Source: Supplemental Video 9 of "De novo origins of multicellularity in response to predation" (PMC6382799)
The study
The authors kept outcrossed populations of the green alga Chlamydomonas reinhardtii, ancestrally unicellular, with or without the filter-feeding predator Paramecium tetraurelia for 50 weekly transfers (about 750 generations). They then isolated strains and compared their life cycles with the ancestral one.

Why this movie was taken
It is one of a set of time-lapses used to describe the life cycle of each isolate. From the order in the text, this one is strain B2-04, from population B2, which evolved with the predator. The algae are filmed without predators in liquid TAP medium near the centre and bottom of a well of a 96-well plate. Single panel, transmitted light, 200x; no fluorescent marker is mentioned, and the algae appear green to dark. Wild-type cells are about 10 µm across. The methods state one image every 30 min for 72 h, but this file has 91 frames, so its exact interval and duration are unsure. No clock or scale bar is visible in the frames supplied.

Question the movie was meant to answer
How does this isolate grow and reproduce over time, and how are cells arranged after they divide?

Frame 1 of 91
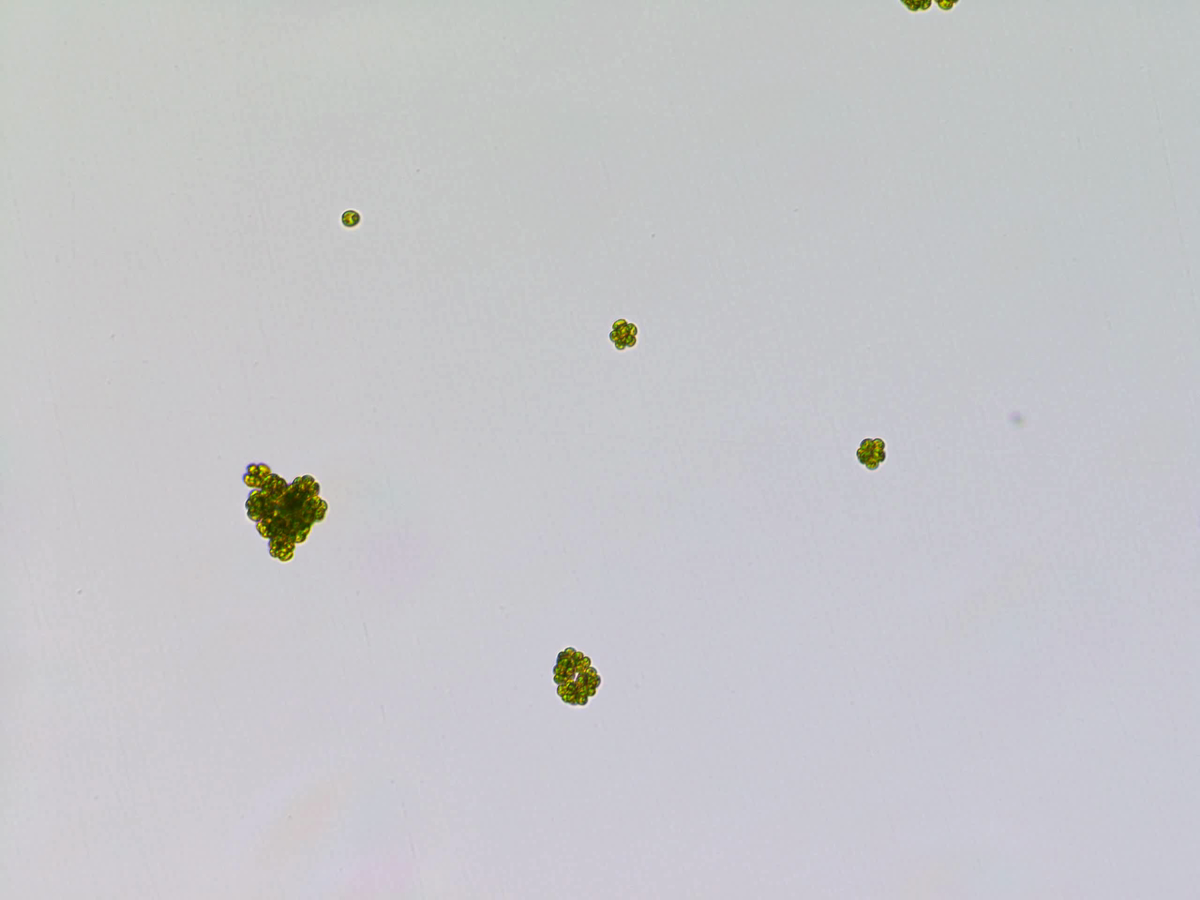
Chlamydomonas normally lives as a single cell that uses light and, in TAP medium, acetate to grow to several times its birth size. It then divides by multiple fission, with a rapid run of divisions inside the mother wall. In the wild type, the daughters secrete a lytic enzyme that digests that wall, then swim apart on two flagella. A multicellular life cycle could arise if daughters fail to separate and stay held by wall or matrix, or if free cells aggregate. Filming this predator-evolved isolate without Paramecium tests whether grouping persists without the threat, and by which route.

The isolate is already mostly multicellular: one solitary cell lies among two compact rosettes of roughly six to eight visible cells, a larger cluster with a small central gap, and a big lobed cluster, with another group cut off by the field edge. The chlorophyll-filled cells supply the contrast, and the big cluster's dark core probably means that cells are stacked in depth. Its lobes are themselves small packets of cells, which suggests successive rounds of division with the products retained, but one still frame cannot exclude aggregation. The solitary cell and the rosettes are the best tests, because any growth there can be traced to known founders.

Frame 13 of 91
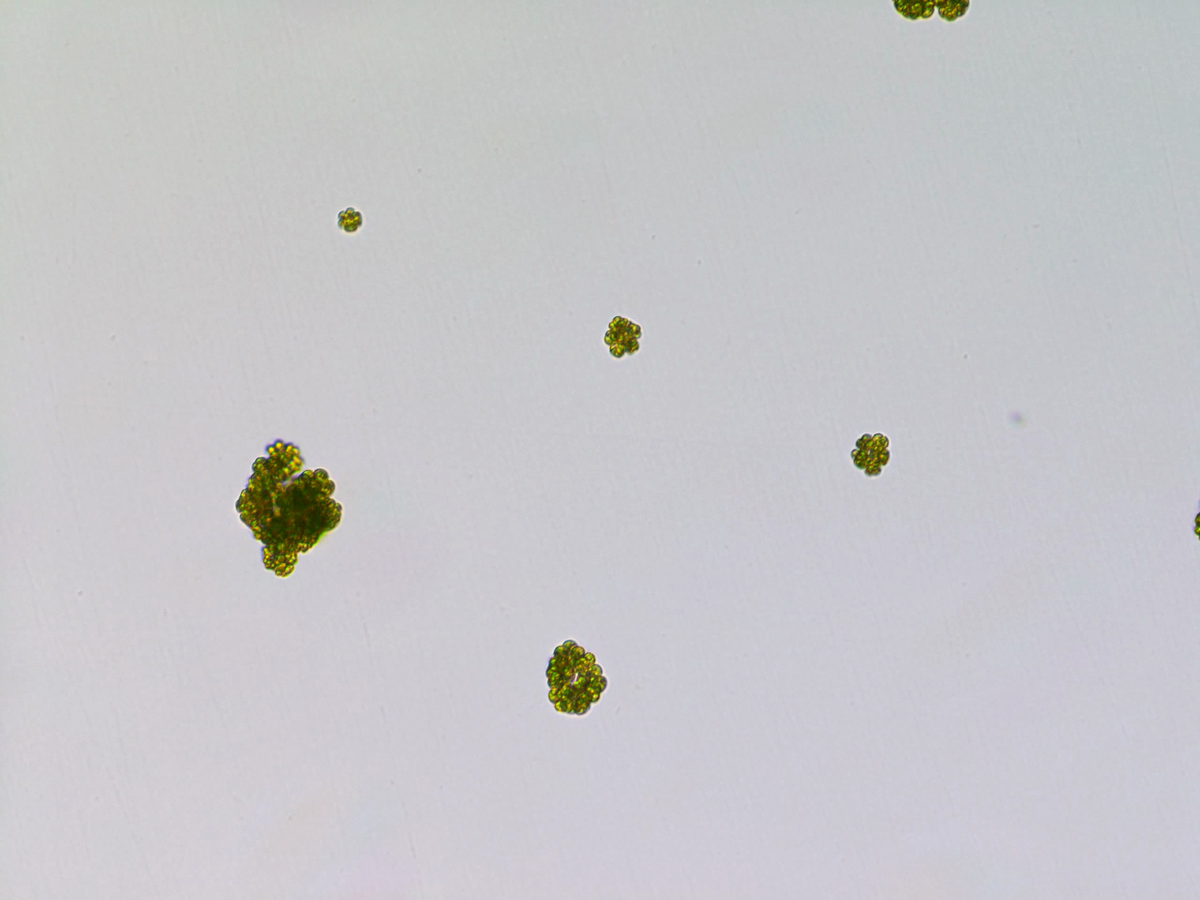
The solitary cell has divided in place and kept its daughters. A furrow appears at frame 3, the cell is two-lobed at frame 4, and by frame 7 it is a miniature rosette of about six visible cells only about a tenth wider than the founder. This rapid run of cleavages mostly partitions existing cytoplasm, as in multiple fission. From then on the same lobes simply enlarge, so the group is now about 30 percent wider than the founder. No other cell joined it, so this group arose clonally, by failed separation rather than aggregation. The daughters bulge outward as distinct lobes, so they are probably held by residual mother wall or sticky matrix rather than tightly enclosed in an intact round wall.

The two rosettes first enlarge as their cells grow, then between about frames 9 and 13 most of their cells divide into smaller ones. Members of a group therefore divide at roughly similar times, though not all together. The ring-like cluster widens around its gap. In the big cluster, the side lobe swings upright and a cleft opens beside it without detaching, probably because growing cells push apart while their attachments hold. None of the tracked groups has visibly released cells.

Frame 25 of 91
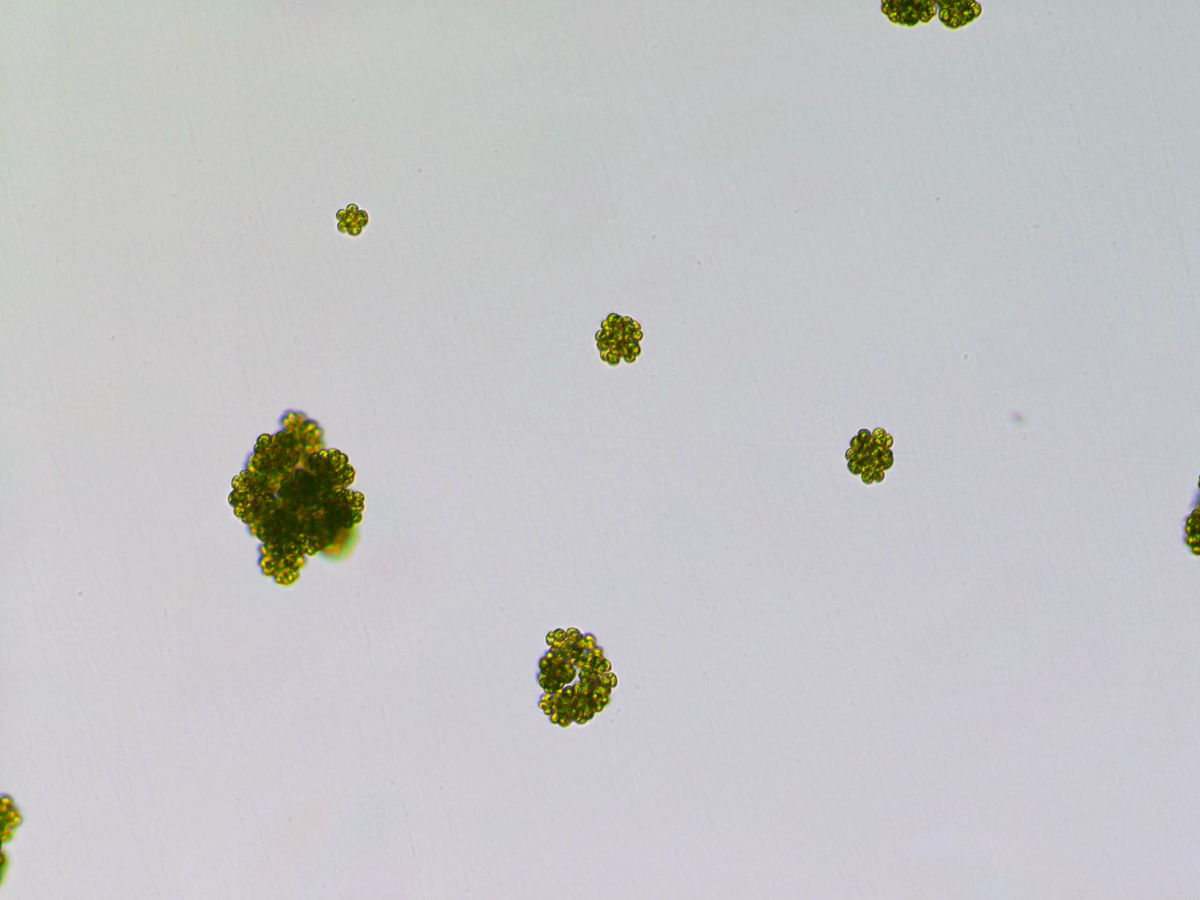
The founder-derived rosette and the two larger rosettes are now mainly growing, and each still holds together. The founder-derived group widens by roughly a third but still shows about six lobes, so its daughters are enlarging after the partitioning phase, probably rebuilding mass from light and acetate before dividing again. The two larger rosettes swell by a similar proportion, with only a late-dividing cell or two, and neither sheds cells nor fuses.

The ring-like cluster is out of step with them, because its cells divide between about frames 14 and 19. As they become packets of smaller cells, the ring opens on one side between frames 17 and 19 and is left as a C around its widened gap. Its cells stay joined around the rest of the arc, so adhesion is probably local, through wall remnants or matrix between particular neighbours. Division and swelling together probably strained a weak contact until it parted, though cells there may only have been touching.

In the big cluster, the cleft largely closes as its lobes expand, so it was not the start of a split. A blurred lobe emerges at its margin, showing growth out of the focal plane. Groups appearing at the field edges have probably expanded or drifted into view; they join none of the tracked clusters.

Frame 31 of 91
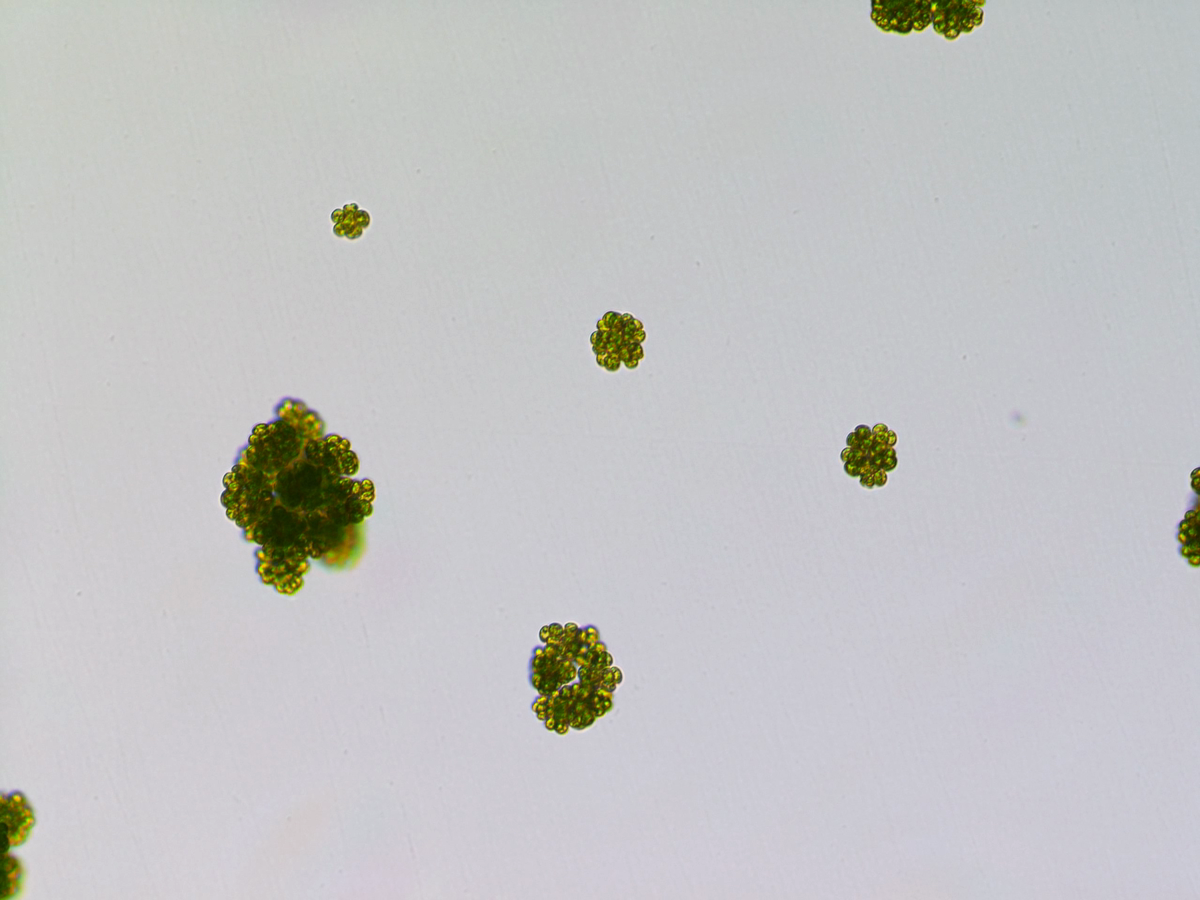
The founder-derived rosette reaches the end of its growth phase and begins a second round of division. It widens by about a sixth as its lobes swell, then one lobe is cleft into smaller bulges at frame 30 and the opposite lobe becomes indented at frame 31. The other lobes are still rounded and whole, so sisters of the same birth divide close together in time but not in unison. This fits the multiple-fission cycle, in which a long growth period separates short bursts of division. The two larger rosettes, which divided later last time, are still only swelling, by a similar proportion.

In the big cluster, lobes push outward on several sides, and a rounded packet near the middle becomes better outlined by narrow gaps. Cells are probably bound more tightly within packets than between them, as expected if each packet descends from one retained mother. The C-shaped cluster becomes rounder as its growing cells crowd the opening, though contact there need not mean renewed adhesion.

Groups at three different field edges all extend inward, which favours growth over drift. No cells swim free or join a tracked group.

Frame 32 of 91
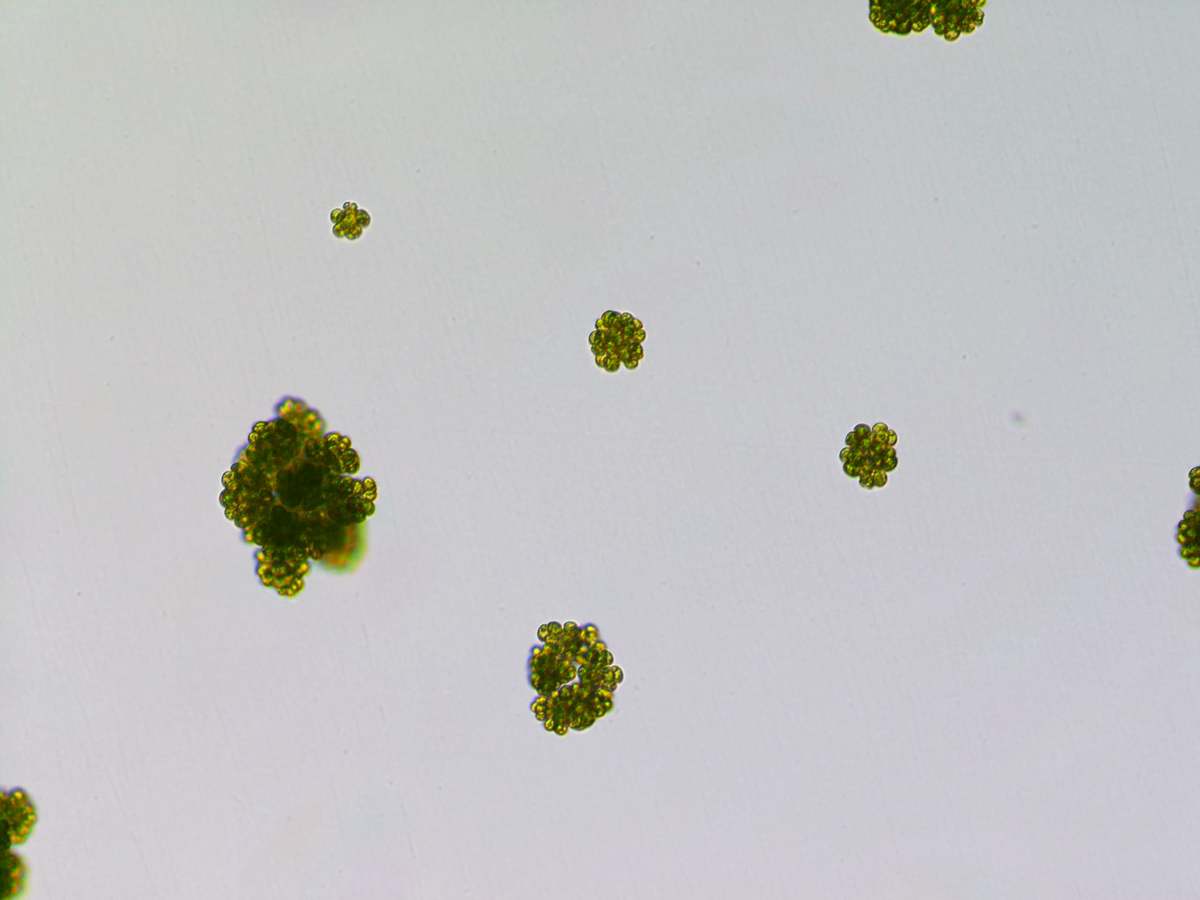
The founder-derived rosette is caught in the act of dividing. The lobe that was only indented one frame earlier is now two rounded daughters with a clear cleft between them, still sitting on the same group. Its neighbours remain undivided, so each lobe goes through cleavage on its own schedule, within a frame or two of its sisters. The daughters bulge apart as soon as they form yet stay attached, which places the failure of separation at the cells' own division rather than in later sticking together.

Elsewhere the step is one of growth alone. The two larger rosettes and the big cluster each widen by about 2 to 3 percent and keep their packets, neighbours and gaps, and the C-shaped cluster also keeps its arrangement. That even expansion fits many cells each adding a little mass. No group detaches or fuses.

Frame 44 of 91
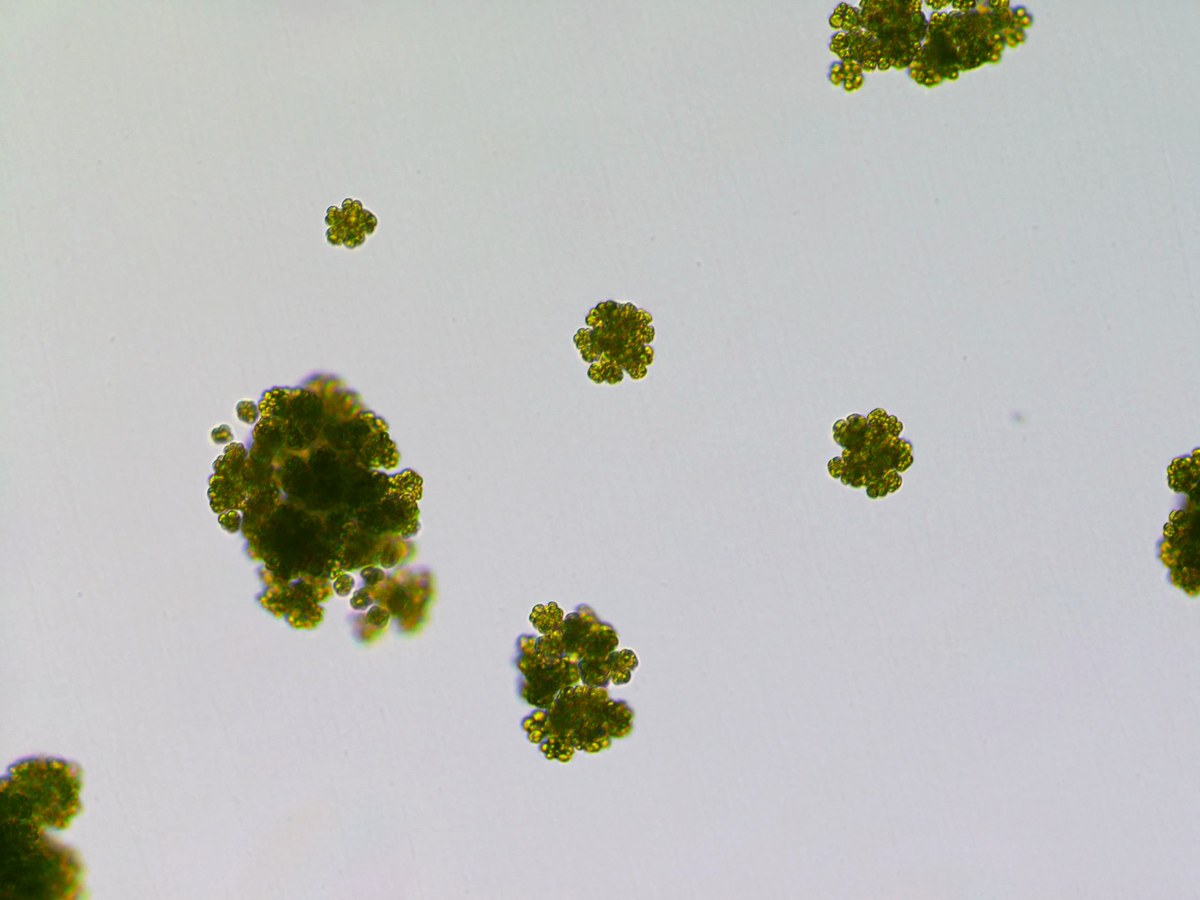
The isolate goes through a broad division phase, and its groups now differ in what they do with the products. The founder-derived rosette completes its second round: its remaining lobes cleave one after another, at about frames 33, 34 and 38, and it widens by about a third without gaining cells from outside. In both larger rosettes, lobes become packets of smaller cells from about frames 35 to 42 while the whole rosette widens by about 40 percent. Cells have therefore both grown and divided, with each mother's daughters kept together, which strengthens the packet-by-descent reading.

The big cluster now gives the first sign of release. Three small bodies appear together in clear medium beside its blurred lobe between frames 35 and 36, one more appears at the opposite margin at frame 37, and several more collect there and around the lobe by frame 41. Several are already lobed, so they are probably tiny packets rather than only single cells. They were probably shed by raised parts of the cluster and sank into focus, although origin elsewhere above cannot be excluded. They shift a little but stay nearby, so nothing here shows swimming.

The C-shaped cluster's cleft deepens between two parts that still touch on one side, probably because swelling packets strain weak contacts.

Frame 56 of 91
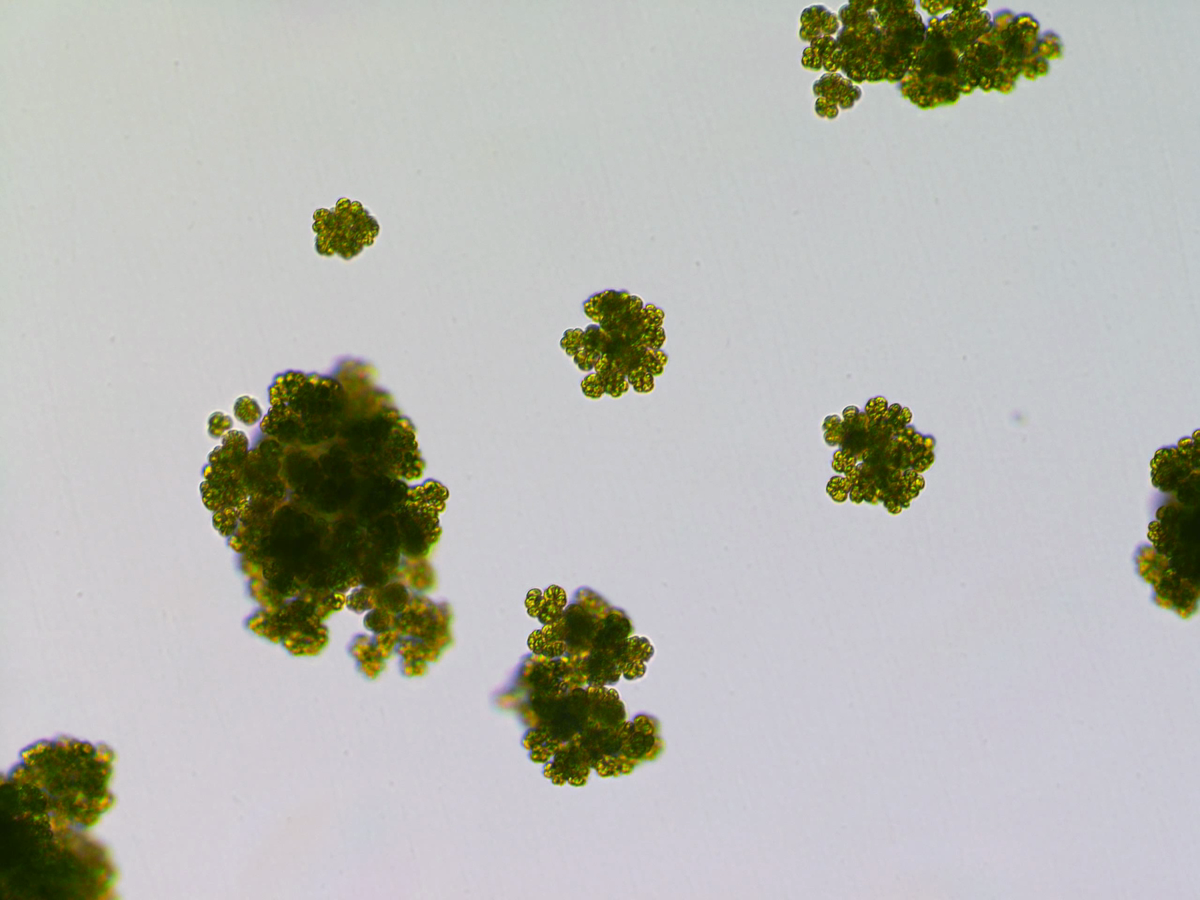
The groups are mainly enlarging again, with scattered divisions, and strain now shows even in the compact rosettes. The founder-derived rosette and both larger ones widen by roughly a quarter to a third. The larger two gain clefts between their lobes while staying whole, as expected if enlarging packets push apart and weaker contacts between packets give way first. The C-shaped cluster opens farther on one side but stays hinged on the other, and a blurred lobe grows out of focus beside that hinge.

The two small bodies at the margin of the big cluster stay close by for the whole interval, each widening by roughly a fifth. The inner one is a smooth, rounded packet and the outer one keeps the three or four lobes it began with. Shed units are therefore alive and growing, but the outer one has not clearly divided yet. At the upper field edge, a small multicellular packet moves outward until only a narrow gap or slender contact remains. This may be the start of release of a ready-made group, but full detachment is not clear. No cell visibly swims away.

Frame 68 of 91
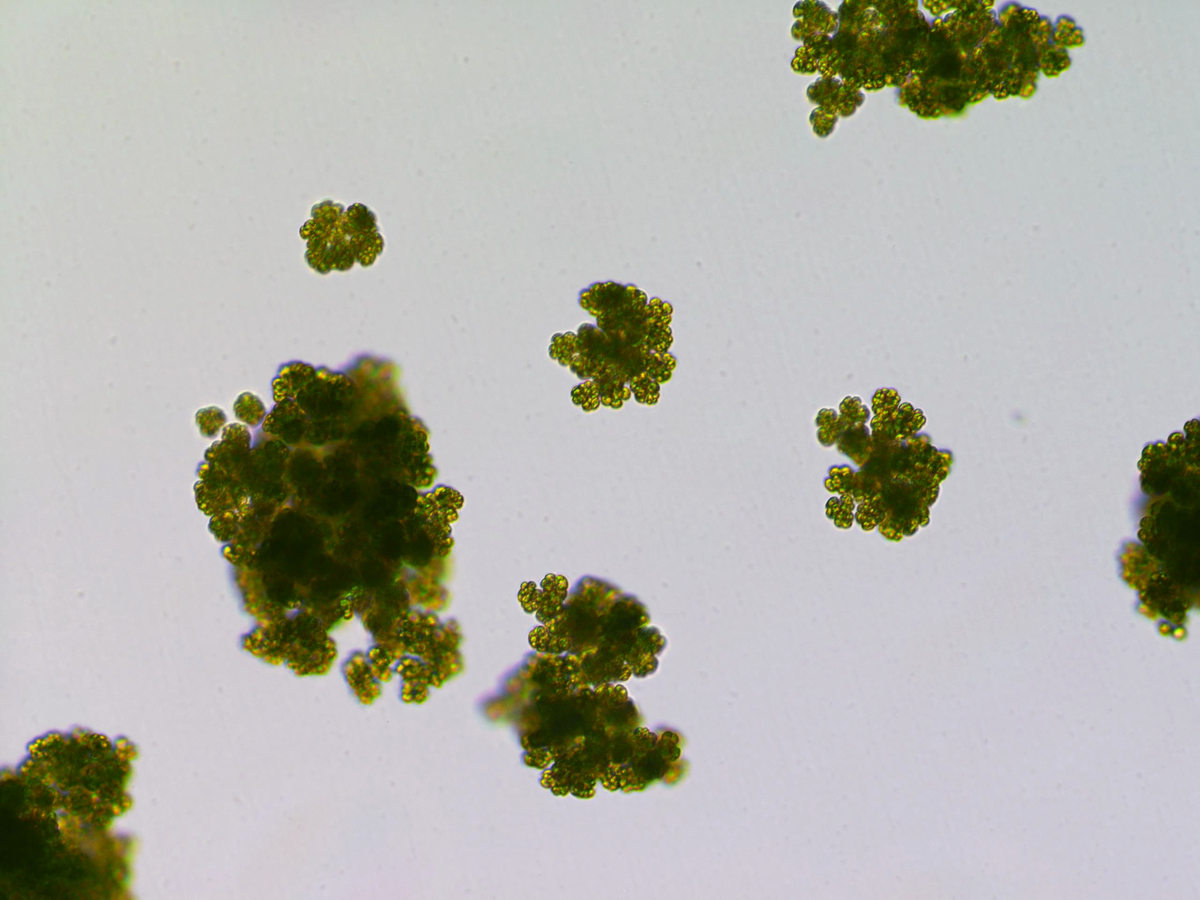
The founder-derived rosette is now repeating the architecture of the larger rosettes, which shows how one cell can build a lobed cluster. Its cells enter a third round of division from about frame 57, again roughly 27 frames after the previous one began. It widens by roughly a quarter, and at frame 63 a notch opens between its lobes, which now look like packets of smaller cells; small gaps appear at its centre by frame 65. Each lobe probably descends from one early daughter, so division keeps sisters close while growth pushes the older packets apart.

The rosette nearest the right edge is further along: its cleft steadily widens into a deep bay, yet its two sides stay joined opposite the opening. The C-shaped cluster also spreads while its hinge holds. These branches could become propagules if their remaining links failed, but none visibly breaks off.

The outer of the two small bodies beside the big cluster now divides in place, its few lobes becoming many smaller cells between about frames 60 and 66, and the products stay together. A small free unit can therefore grow and divide by the same retained route as the founder. The small packet at the upper field edge extends a lobe outward and stays beside its parent cluster.

